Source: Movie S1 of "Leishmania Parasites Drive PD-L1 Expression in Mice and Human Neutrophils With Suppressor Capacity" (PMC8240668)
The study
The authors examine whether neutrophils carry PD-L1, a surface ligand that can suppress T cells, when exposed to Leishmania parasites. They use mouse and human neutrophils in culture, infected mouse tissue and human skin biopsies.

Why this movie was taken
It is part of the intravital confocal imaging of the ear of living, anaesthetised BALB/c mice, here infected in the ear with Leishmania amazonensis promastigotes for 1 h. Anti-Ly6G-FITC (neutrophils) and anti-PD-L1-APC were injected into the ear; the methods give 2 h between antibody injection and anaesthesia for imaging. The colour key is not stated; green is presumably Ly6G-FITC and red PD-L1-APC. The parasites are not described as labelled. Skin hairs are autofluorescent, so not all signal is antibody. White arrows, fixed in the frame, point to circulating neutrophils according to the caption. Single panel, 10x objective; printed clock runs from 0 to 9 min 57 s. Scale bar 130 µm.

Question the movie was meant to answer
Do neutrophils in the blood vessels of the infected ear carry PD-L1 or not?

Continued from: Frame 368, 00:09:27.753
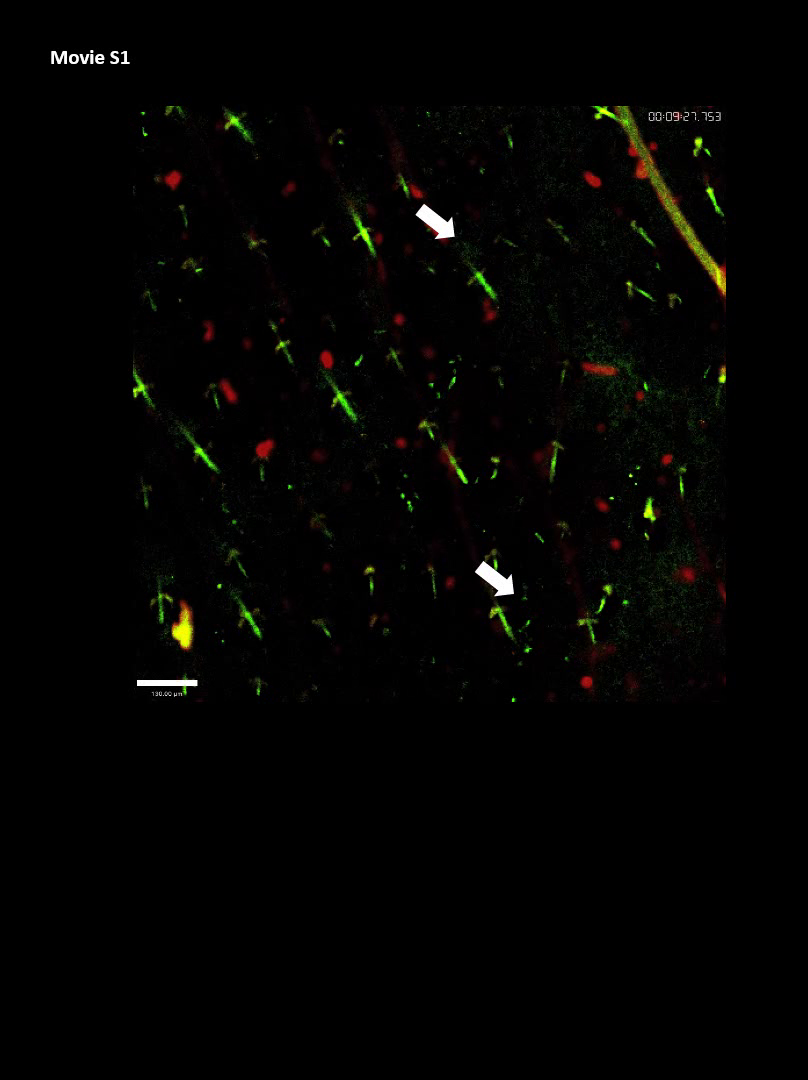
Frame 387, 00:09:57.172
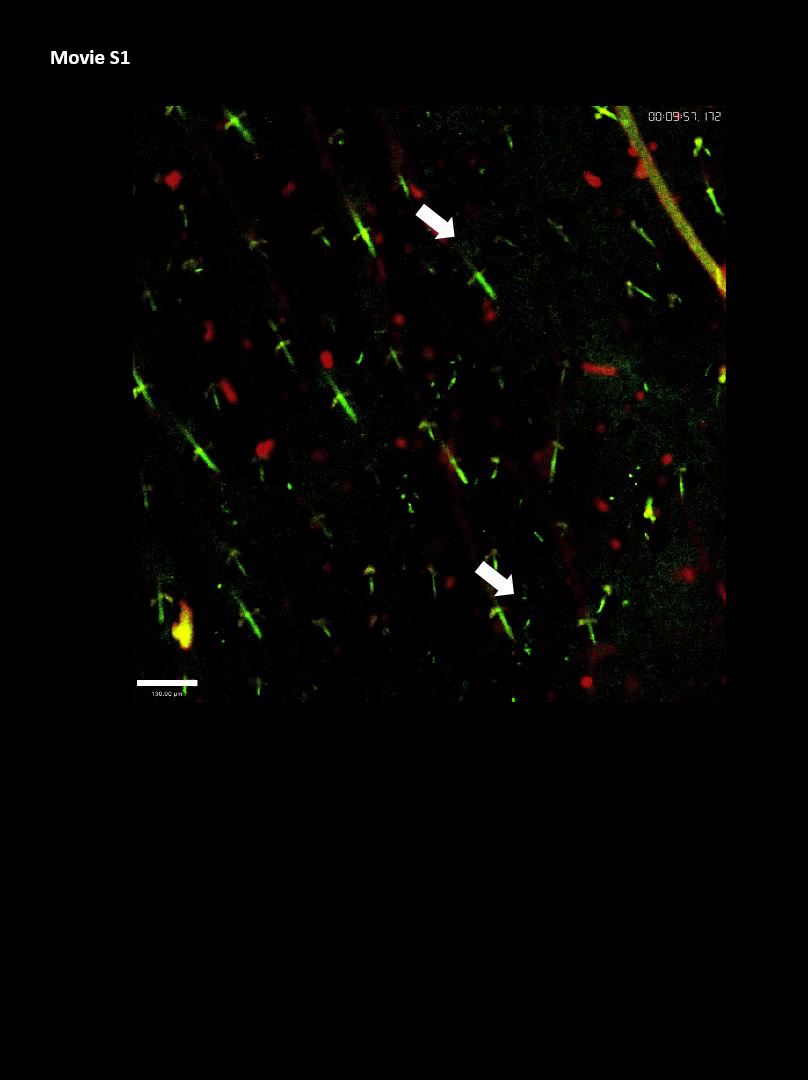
Over the last half minute the presumed neutrophils are mostly held in place, with only small local adjustments. The oblique Ly6G-positive body above the lower arrow and the cell beyond the PD-L1 rod barely move. The newly lodged cell beside the oval PD-L1 body stays and becomes slightly more upright, as a cell adhering or confined in a narrow vessel might. Bodies in the mid-field chain and the group left of the mid-field hairs change spacing slightly, so slow rearrangement probably continues there.

None of these cells gains visible PD-L1 signal, and the large PD-L1 bodies remain fixed. The movie therefore favours neutrophils without detectable PD-L1 at this early stage, although unmarked vessel walls leave their intravascular position inferred. Both channels have dimmed since the start, the Ly6G channel by about half and the PD-L1 channel by about a third, so weak PD-L1 would be hardest to see on these last cells. Nor can the movie exclude PD-L1 appearing later or after neutrophils enter tissue.

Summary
Neutrophils travel through skin vessels in blood and can slow, adhere and crawl where endothelium is activated or a capillary is tight. In this ear, early in *Leishmania* infection (nominally 1 h, perhaps about 3 h at imaging), presumed Ly6G-positive cells behaved in three ways. Some appeared in a single scan, as fast blood-borne cells would. Some glided: three cells in turn passed the upper arrow along one course (0:00–0:15, 4:07–4:36, from 7:23) at about 1–3 µm/s. Others stopped and started. A body near the lower arrow arrived at 0:49, crept, jumped about 30 µm in 3 s at 3:06–3:09, entered one limb of a fork as a faint streak there vanished, then crept until about 8:12 and nearly stopped. A second cell ran the same line and met it at 5:15. A crescent-shaped cell was held beneath the PD-L1 rod from 3:30, then slid away along a curve by 5:32. The mid-field and lower-arrow chains exchanged cells throughout. Together the tracks trace a branching set of narrow routes, although walls and parasites were not visible and no entry into tissue could be identified. The large presumed PD-L1 bodies stayed fixed.

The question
The movie answers partly: presumed neutrophils show no detectable PD-L1, and most of the strong PD-L1 signal lies in separate, fixed bodies. The best evidence is from cells held through many scans, such as the crescent-shaped cell (3:30–5:32), the oblique body (3:09–9:57), the cell beyond the rod's end (7:49–9:57) and the one beside the oval PD-L1 body (8:42–9:57). Across the field apart from its outermost margins, no moving or transient body was PD-L1-dominant; moving bodies carry only a small, steady PD-L1-channel component of about a quarter of their Ly6G signal, as colour rendering or spill-over could give. The same search finds small PD-L1-dominant specks in the paper's 60-day movie, though display settings may differ. The fixed mass near the scale bar carries both signals but is too large to be one neutrophil. Intravascular position is inferred, dye assignment is presumed, fading lowers sensitivity late on, and dim PD-L1 or poor anti-PD-L1 access remains possible. Without an uninfected ear, the movie cannot isolate the effect of infection.

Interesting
First, successive cells use the same routes and stopping places: beneath the PD-L1 rod (before 1:43, 3:30–5:32, 6:25–6:43), at the fork, and past the upper arrow. I am confident of the recurrence. In mouse ear skin leukocytes roll in venules but not capillaries (PMC5438556), so these halts could be adhesion in venules or plugging of capillaries; PD-L1 need not be involved. Labelling endothelium and plasma, then blocking integrins or ICAM-1, would separate these.

Second, the large PD-L1 bodies never move and several lie beside follicles. They could be PD-L1-bearing skin cells, or sebaceous or other follicle structures that trap antibody or autofluoresce. I am confident they are not circulating cells, but not of their identity. Isotype-APC, unstained and PD-L1-deficient ears, with lipid and macrophage markers, would test this.

Third, single cells alternate between creeping at micrometres per minute and jumps near 10 µm/s or more. Crawling alone cannot give the jumps, so intermittent pressure release in narrow blood vessels is likely; slow tracks in lymphatics, where neutrophils also crawl (PMC5347029), are not excluded. Parasite- versus saline-injected ears, imaged faster with labelled plasma and lymphatics, would show whether infection or injection injury slows the flow.

